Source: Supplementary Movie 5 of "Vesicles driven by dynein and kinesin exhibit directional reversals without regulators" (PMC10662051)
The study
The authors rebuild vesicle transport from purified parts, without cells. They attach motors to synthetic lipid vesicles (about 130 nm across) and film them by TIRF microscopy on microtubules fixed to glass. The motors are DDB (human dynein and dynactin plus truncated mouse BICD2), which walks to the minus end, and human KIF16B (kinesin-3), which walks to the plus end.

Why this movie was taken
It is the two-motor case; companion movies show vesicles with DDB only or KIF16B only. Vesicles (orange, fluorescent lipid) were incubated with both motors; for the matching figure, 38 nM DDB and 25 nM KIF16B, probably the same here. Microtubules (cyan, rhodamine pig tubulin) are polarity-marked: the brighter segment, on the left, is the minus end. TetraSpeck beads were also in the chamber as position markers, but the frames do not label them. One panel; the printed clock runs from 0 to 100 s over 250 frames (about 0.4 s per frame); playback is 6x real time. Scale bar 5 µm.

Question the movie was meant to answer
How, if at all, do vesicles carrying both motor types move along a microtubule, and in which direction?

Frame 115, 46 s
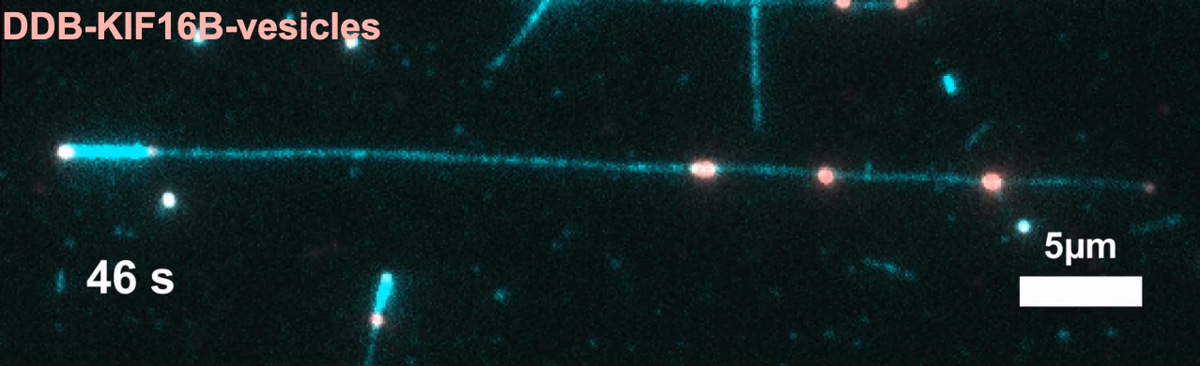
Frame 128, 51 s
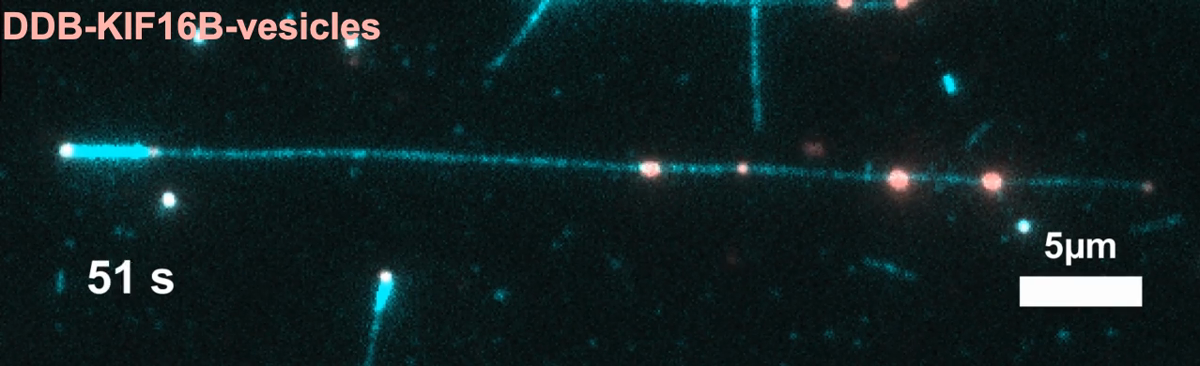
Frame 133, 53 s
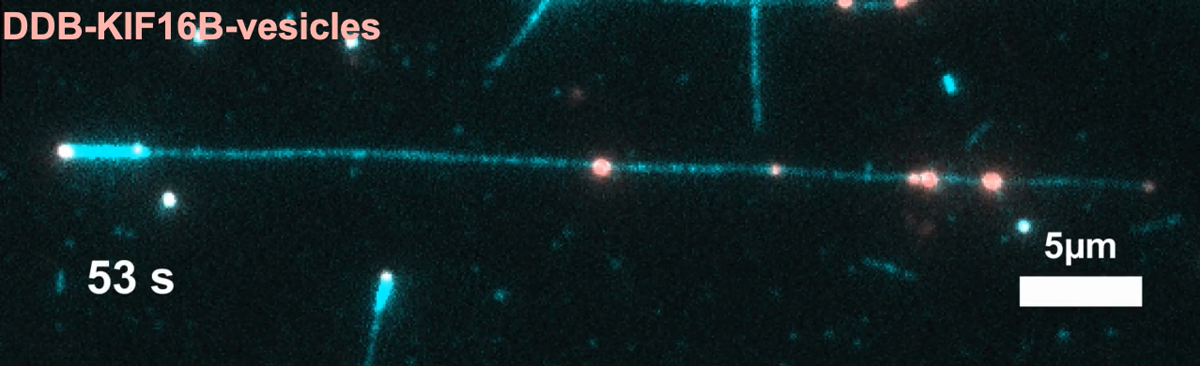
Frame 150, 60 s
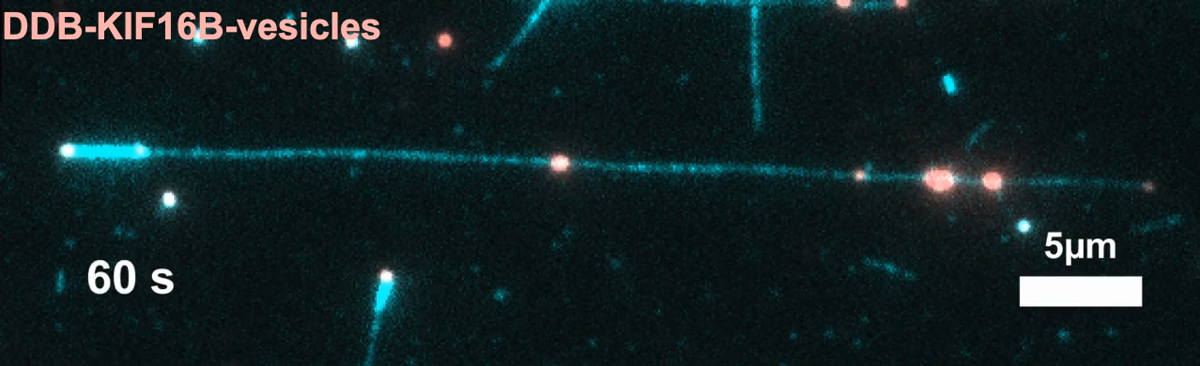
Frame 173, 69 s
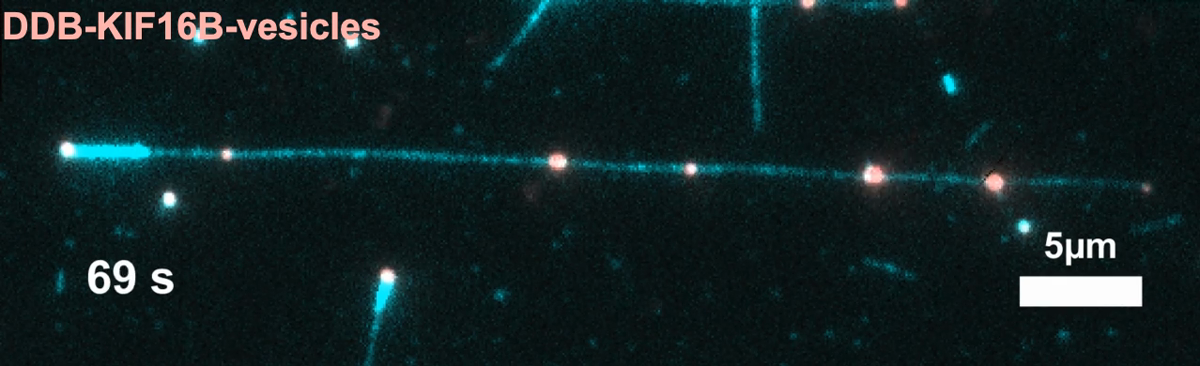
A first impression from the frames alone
The longest arrests end mainly with minus-ward movement, even when KIF16B brought the cargo in. Seen: the vesicle at the segment edge rests about 9 s and leaves minus-ward. The fragment-side vesicle arrives plus-ward, stops about 25 s and leaves minus-ward at about 83 s. The stalled runner leaves minus-ward at 84 s after more than 10 s. Shorter stalls of the leader (near 14.5-20 s and 38-44 s) ended plus-ward. Inference: an even tug-of-war should release either way, so a minus-ward bias after long arrests would fit a DDB that is bound but static and then starts stepping. The sample is tiny.

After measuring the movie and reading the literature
No proven minus-end bias after long vesicle stops
In this movie 4 or 5 of 6 long vesicle stops ended toward the microtubule minus end, but the second-longest ended the other way and the numbers are too small to show that stop length predicts the exit direction.

The tests needed here are exit direction against stop duration, the same within entry direction, and a motor label or ratio series. The first two gave no robust effect; the third cannot be run on this movie.

The reader noticed that vesicles carrying both DDB and KIF16B seem, after their longest stops, to leave toward the minus end. I traced the vesicles on the main track. The stops described are real: the dim vesicle at the bright segment rests 9.6 s, steps minus-ward, rests 8.0 s and leaves minus-ward; the vesicle at the tubulin fragment arrives plus-ward, waits 24.1 s and leaves minus-ward; the stalled runner waits 13.7 s and leaves minus-ward; the leader's 5.2 s and 6.8 s stalls end plus-ward. Drift and repeated frames do not explain these.

The generalisation is weaker. Of 6 stops lasting 8 s or more, 4 ended minus-ward, 1 plus-ward and 1 is ambiguous. The plus-ward one, 19.7 s, is the second-longest and belongs to the reversed vesicle the reader names but leaves out of the argument. Three stops under 4 s also ended minus-ward. Fisher p runs from 0.05 to 0.59 with cut-off and scoring, permutation within entry direction gives 0.30-0.46, and none of 8 pause definitions gives p below 0.05. 'Even when KIF16B brought the cargo in' rests on one clean case here and one in Movie 6, a stop of about 48 s.

A simpler account covers most of it. Vesicles resume the direction they had in 11-12 of 15 stops. The paper reports that pauses before a reversal are longer, 5.2 versus 2.4 s, though this movie alone is too small to confirm that (p = 0.04-0.26). Its Supplementary Fig. 3c shows long stops ending in either direction, Supplementary Fig. 4 shows slow minus-ward drift within pauses, and Fig. 2d is this movie's kymograph.

The mechanism, a bound but static DDB that later steps, is untested: no motor is labelled. It is already proposed in PMC9545524 for DDB-kinesin pairs. Against it as the sole cause, about 20% of KIF16B are static versus 10% of DDB, and KIF16B-only vesicles pause up to about 33 s. The 24 s stop sits at a possible junction, and two other long stops end as another vesicle touches, though only 4 of 11 contacts precede release.

Verdict: individual stops confirmed; minus-end bias after long stops not established; the solid part is in the source paper. Pause duration split by exit direction in the authors' full set remains open.

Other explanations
1. A bound but static DDB ('stuck' state) that resumes stepping (about 15% as the cause of a real exit bias). For: C and the Movie 6 vesicle enter plus-ward and leave minus-ward; PMC9545524 reports such pauses in DDB-kinesin-3 pairs. Against: B leaves plus-ward after 19.7 s; about 20% of KIF16B are static versus about 10% of DDB. Test needed: labelled motors, or the DDB:KIF16B ratio series; neither can be run here.

2. Static KIF16B or motor-independent sticking (possible for single stops). For: KIF16B-only pauses reach about 33 s in Fig. 4b, near the reader's own refuting condition. Against: it sets no exit direction.

3. Obstacle or junction for vesicle C. For: it stops where a tubulin fragment touches the track; the authors discard tracks at junctions. Against: A passes plus-ward, and A and D minus-ward, without stopping.

4. Release by a passing vesicle. For: B's stop ends 4 frames after A reaches it, D's as B touches it. Against: 4 of 11 contacts overall, binomial p = 0.20; C ignored two passers and F ignored one.

5. Identity swap at crossings: unlikely for B and D, since B stays large and D small, but saturated spots limit this check.

6. Drift or repeated frames: excluded.

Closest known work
PMC10662051 (source, opened): same assay and movie; longer reversal pauses, inactive motors, minus-ward pause drift, long pauses ending either way. Differs: no split of duration by exit direction.
PMC9545524 (passages opened): nearest for the mechanism. DDB paired with kinesin-1, -2 or -3 on DNA; pauses attributed to a stabilised DDB 'stuck' state rather than a stalemate, up to 22% longer when interrupting plus-end movement. Differs: single pairs, no vesicle, switches rare, no exit-direction test in the passages read.
What is left as new: only the untested question whether exit direction depends on pause duration.
PMC6579510 (abstract only): axonal mitochondria mostly keep direction after a pause.
PMC11130734 (abstract only): isolated phagosomes move both ways in vitro.

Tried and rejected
Duration versus exit direction at 8, 9 and 12 s cuts, Mann-Whitney, permutation within entry direction, and 8 pause definitions: no robust effect. Longer reversal stops in this movie alone: same direction as the paper, p = 0.04-0.26, not firm. Contact-triggered release: 4 of 11, p = 0.20. Drift and repeated frames: excluded. Identity swaps at two key crossings: not supported. Exit bias in single-motor movies: not testable. First track-centre fit was replaced.

